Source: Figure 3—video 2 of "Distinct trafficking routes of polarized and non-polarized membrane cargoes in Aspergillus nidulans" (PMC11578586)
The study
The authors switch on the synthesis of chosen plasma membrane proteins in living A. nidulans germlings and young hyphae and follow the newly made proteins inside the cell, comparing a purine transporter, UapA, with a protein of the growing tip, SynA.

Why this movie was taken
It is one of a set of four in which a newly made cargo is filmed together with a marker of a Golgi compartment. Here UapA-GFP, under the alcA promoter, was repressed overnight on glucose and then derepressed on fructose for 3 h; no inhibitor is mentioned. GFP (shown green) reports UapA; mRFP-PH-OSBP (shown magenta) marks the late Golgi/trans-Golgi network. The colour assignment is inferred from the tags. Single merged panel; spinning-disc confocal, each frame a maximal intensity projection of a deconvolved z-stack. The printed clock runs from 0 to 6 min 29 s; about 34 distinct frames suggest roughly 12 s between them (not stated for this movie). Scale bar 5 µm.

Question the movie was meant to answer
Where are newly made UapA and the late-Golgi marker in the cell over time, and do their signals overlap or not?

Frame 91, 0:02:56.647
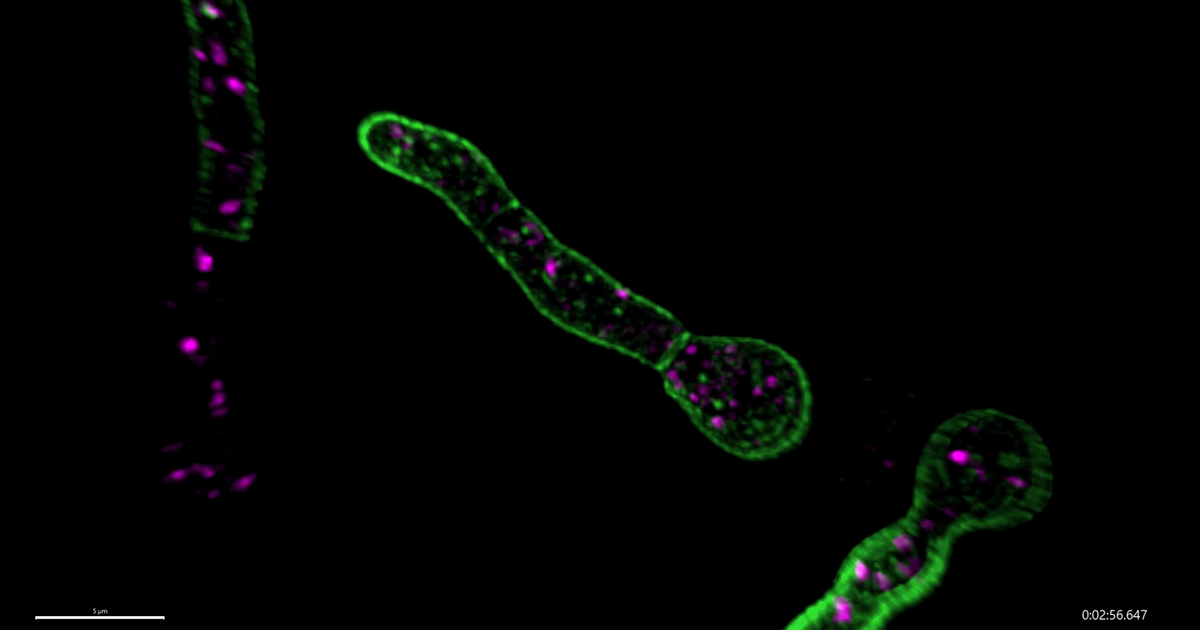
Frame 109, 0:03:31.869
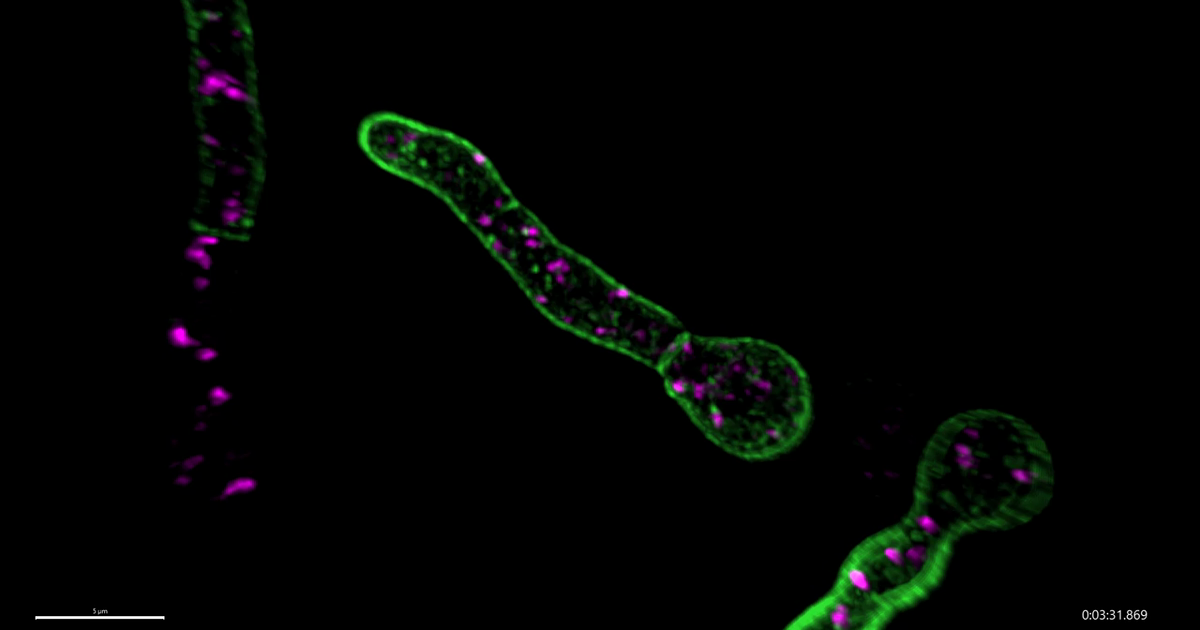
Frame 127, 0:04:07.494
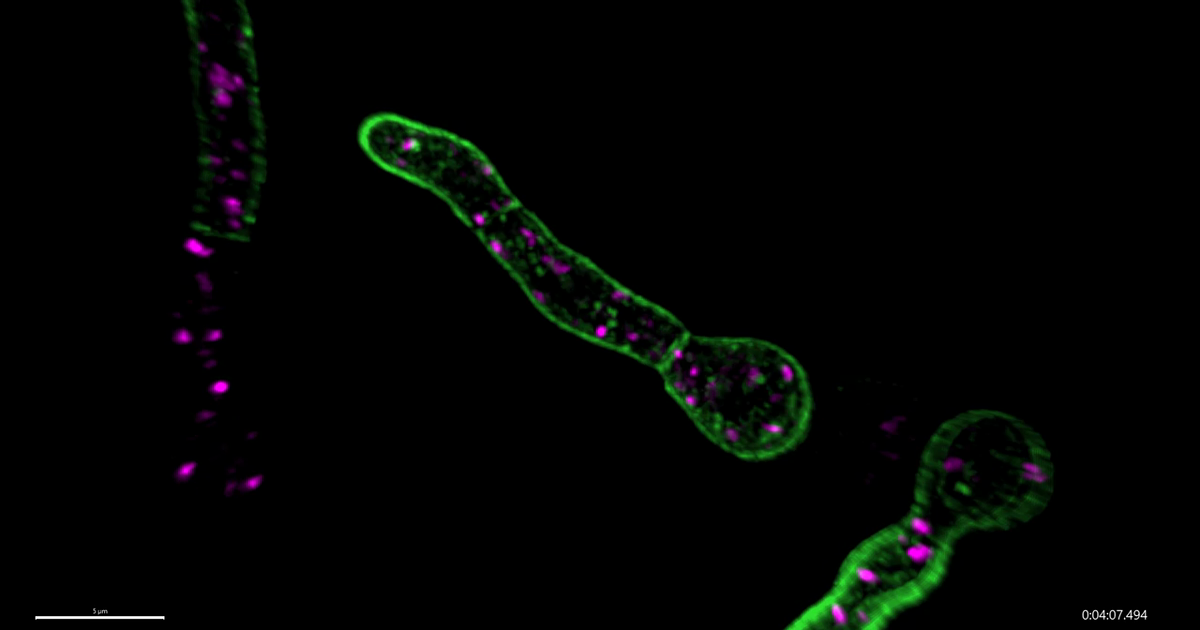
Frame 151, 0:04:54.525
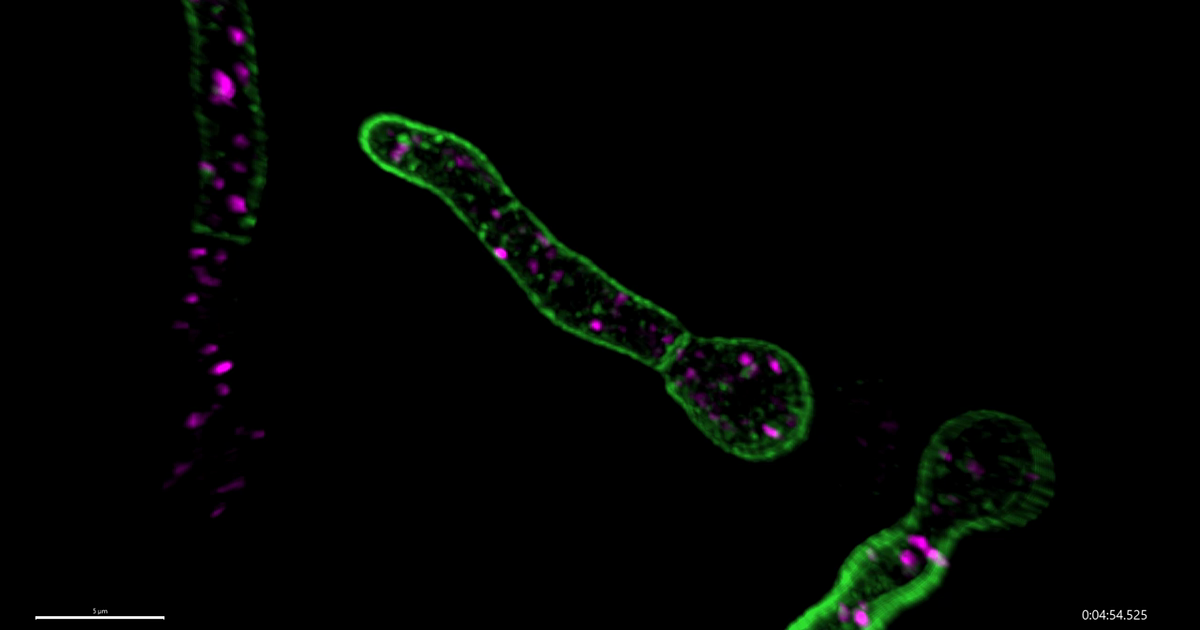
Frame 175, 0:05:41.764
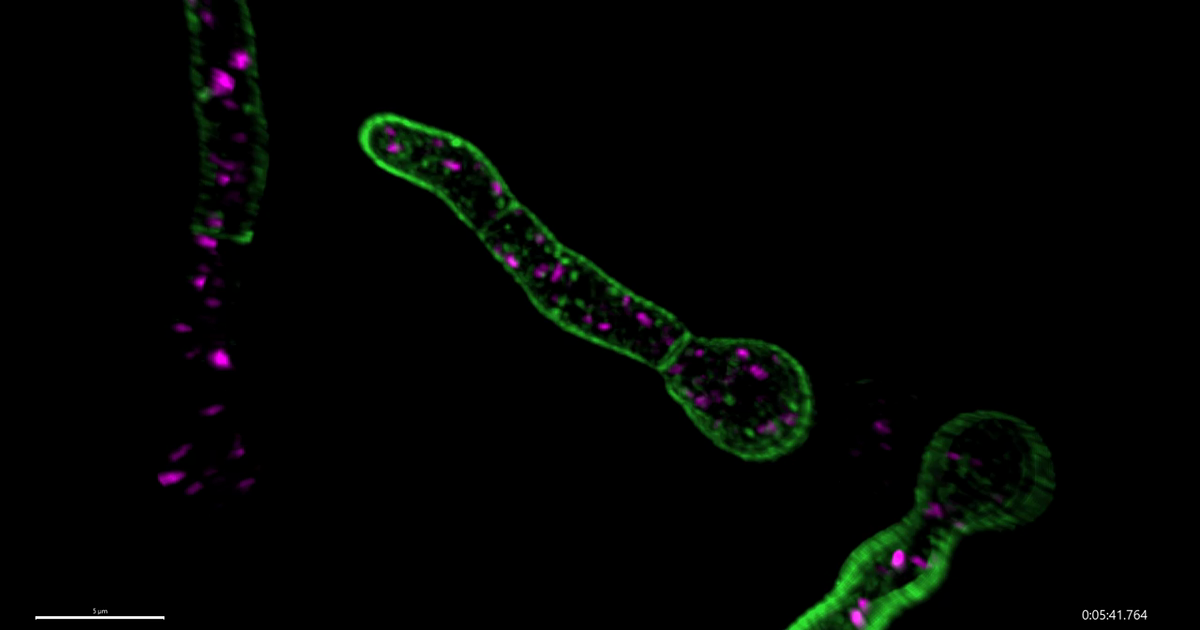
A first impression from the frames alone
Ordered hand-over in one spot: UapA touches a faint late-Golgi body, PH-OSBP rises, the two merge, then PH-OSBP fades first and UapA remains. Frames: UapA edges a faint Golgi body at 3:43. The Golgi body brightens at 3:55, the pair is one nearly white spot at 4:19, UapA dominates at 4:30-4:42, and UapA weakens by 4:54. Known: fungal late-Golgi cisternae gain and then lose PH-OSBP as they mature into post-Golgi carriers. Inference: this order is what a cisterna carrying some UapA through maturation would show, so it is the movie's best candidate exception to mostly Golgi-free delivery. UapA retrieved from the surface and returned to the TGN, or two bodies crossing at different depths, would look similar.

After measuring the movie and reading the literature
Transporter spot and Golgi body meet and part
Once, in the one fungal cell examined, a spot of newly made transporter stayed beside a Golgi body for about a minute, overlapped it in a single image and then separated from it; chance meeting is the simplest explanation but one event cannot rule out brief real contact.

The tests that would settle this (3D distances, a RabE marker, blocked endocytosis) cannot be run on a merged projection. What follows concerns one event in one germling.

The question is whether a spot behind the apex shows a Golgi cisterna carrying UapA through maturation, a possible exception to the Golgi-free delivery the authors propose.

The meeting is real, but it has fewer steps than described. There are 34 distinct time points about 12 s apart. A bright UapA spot and a PH-OSBP body lie side by side from 3:44. The Golgi signal more than doubles at 3:56. The peaks coincide (0.04 um) only at 4:19. By 4:43 they are 0.25 um apart, and at 5:07 about 0.54 um.

The final step fails when the series is followed further. At 4:31 the Golgi body stretches into a bar, then moves tipward, meets a neighbour and is as bright as before by 5:30. The green spot weakens after they part. Identity through that meeting is inferred. UapA brightness sits near the display ceiling, so loading cannot be read.

Is the meeting more than chance? Across the cell, UapA peaks coincide with 1.0% of Golgi peaks, below the 2.4% found at shifted times; SynA gives 46% against 8%. A pair lasting five time points with a merge was seen once, and 7 of 25 time shifts and 26 of 64 spatial offsets give at least one. The same detector finds 28 SynA tracks against a chance mean of 6.3. Evidence the other way: at the full length of six points, chance gives one in 1 of 25 shifts and 13 of 64 offsets, and in the apical part alone in 0 of 25 and 3 of 64. That region was chosen after the fact and the offsets lose peaks, but a brief real contact is not excluded. The pair also moves tipward together for three time points.

Golgi pulses rise and fall elsewhere with little UapA: 16 of 24 detections have green of 32 or less. The colours show no useful lag; in the apical part UapA slightly leads (0.053), opposite to the proposed order.

I therefore favour chance meeting (about 70%), then brief contact without cargo passage (17%), maturation with cargo (8%) and retrieved UapA (5%).

The source paper reports no overlap for this pair, and its Figure 3A zoom shows another UapA spot abutting a Golgi body at 0:00-0:12 in this germling, apart by 0:36. In yeast, cargo stays inside the maturing cisterna (PMC6504898); here it parts. What is new is one longer instance, which scores low.

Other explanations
1. Real but brief contact or tethering without cargo passage, about 17%. For: co-movement over 133-145, rarity of the full event in the apical null (3 of 64, 0 of 25). Against: no excess over chance in the whole cell; one event.
2. Late-Golgi cisterna carrying UapA through maturation, about 8%. For: the event's length and one true superposition. Against: UapA is beside the body before PH-OSBP rises, the partners part, PH-OSBP signal returns, and the population shows no excess. Time correlation of the two colours peaks at 0.026 at lag 0 in the whole cell (0.54 for SynA); in the apical part it peaks at 0.053 with green EARLIER than red by two time points, the opposite of UapA persisting after PH-OSBP, though tiny. A second whole-cell value of 0.026 at lag +11 shows the noise level.
3. Surface UapA retrieved to the TGN, about 5%. For: membrane UapA is already strong near the apical endocytic zone (established knowledge). Against: as for 2; no endocytosis block in this movie.
4. Display effects. Bleed-through cannot make red peaks of 217-247, so the spots are real. Near-ceiling display exaggerates the "white" spot, and the paper does not say in the passages read whether channels were taken simultaneously; a delay could offset or overlay moving bodies.

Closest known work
Nearest: PMC11578586 (source, opened). Same strain and germling, same kind of touch-and-part in Fig 3A. Left as new: only one longer instance near the tip, with one superposed time point.
PMC6504898 (opened): in yeast, cargo Axl2 stays in a cisterna through maturation to the TGN, by three-colour 4D imaging (9 and 17 events). This is the order the first reader had in mind; here cargo sits beside the marker and parts from it.
PMC10664280 (opened): mammalian EGFP-GPI release in phase with mCherry-PH-OSBP waves. Same probe domain, different cell and cargo.
PMC9021693 (opened by keyword only; only reference-list passages returned): Golgi bypass, by its abstract.
PMC7332984 (not available).

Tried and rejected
- First crop was off target.
- Time-lag correlation gave no support for green persisting after red.
- All 9 close coincidences listed: no second example of the order.
- Duplicate images removed; no splice or jump seen in frame differences.
- Spatial-offset null and SynA track control added. They weakened the chance explanation for the apical region and lowered its probability.
- My PCC for SynA/PH-OSBP is 0.29, not the paper's 0.74, and for UapA/SedV 0.17, not 0.01. I used whole interiors of display-scaled movies, so my PCC values are not comparable with the authors'. UapA-SedV peaks coincide above shifted pairs (18.5% against 3.5%); this was not pursued and needs raw channels.
- Time shifts and offsets within one cell are not independent; fractions are indicative only.

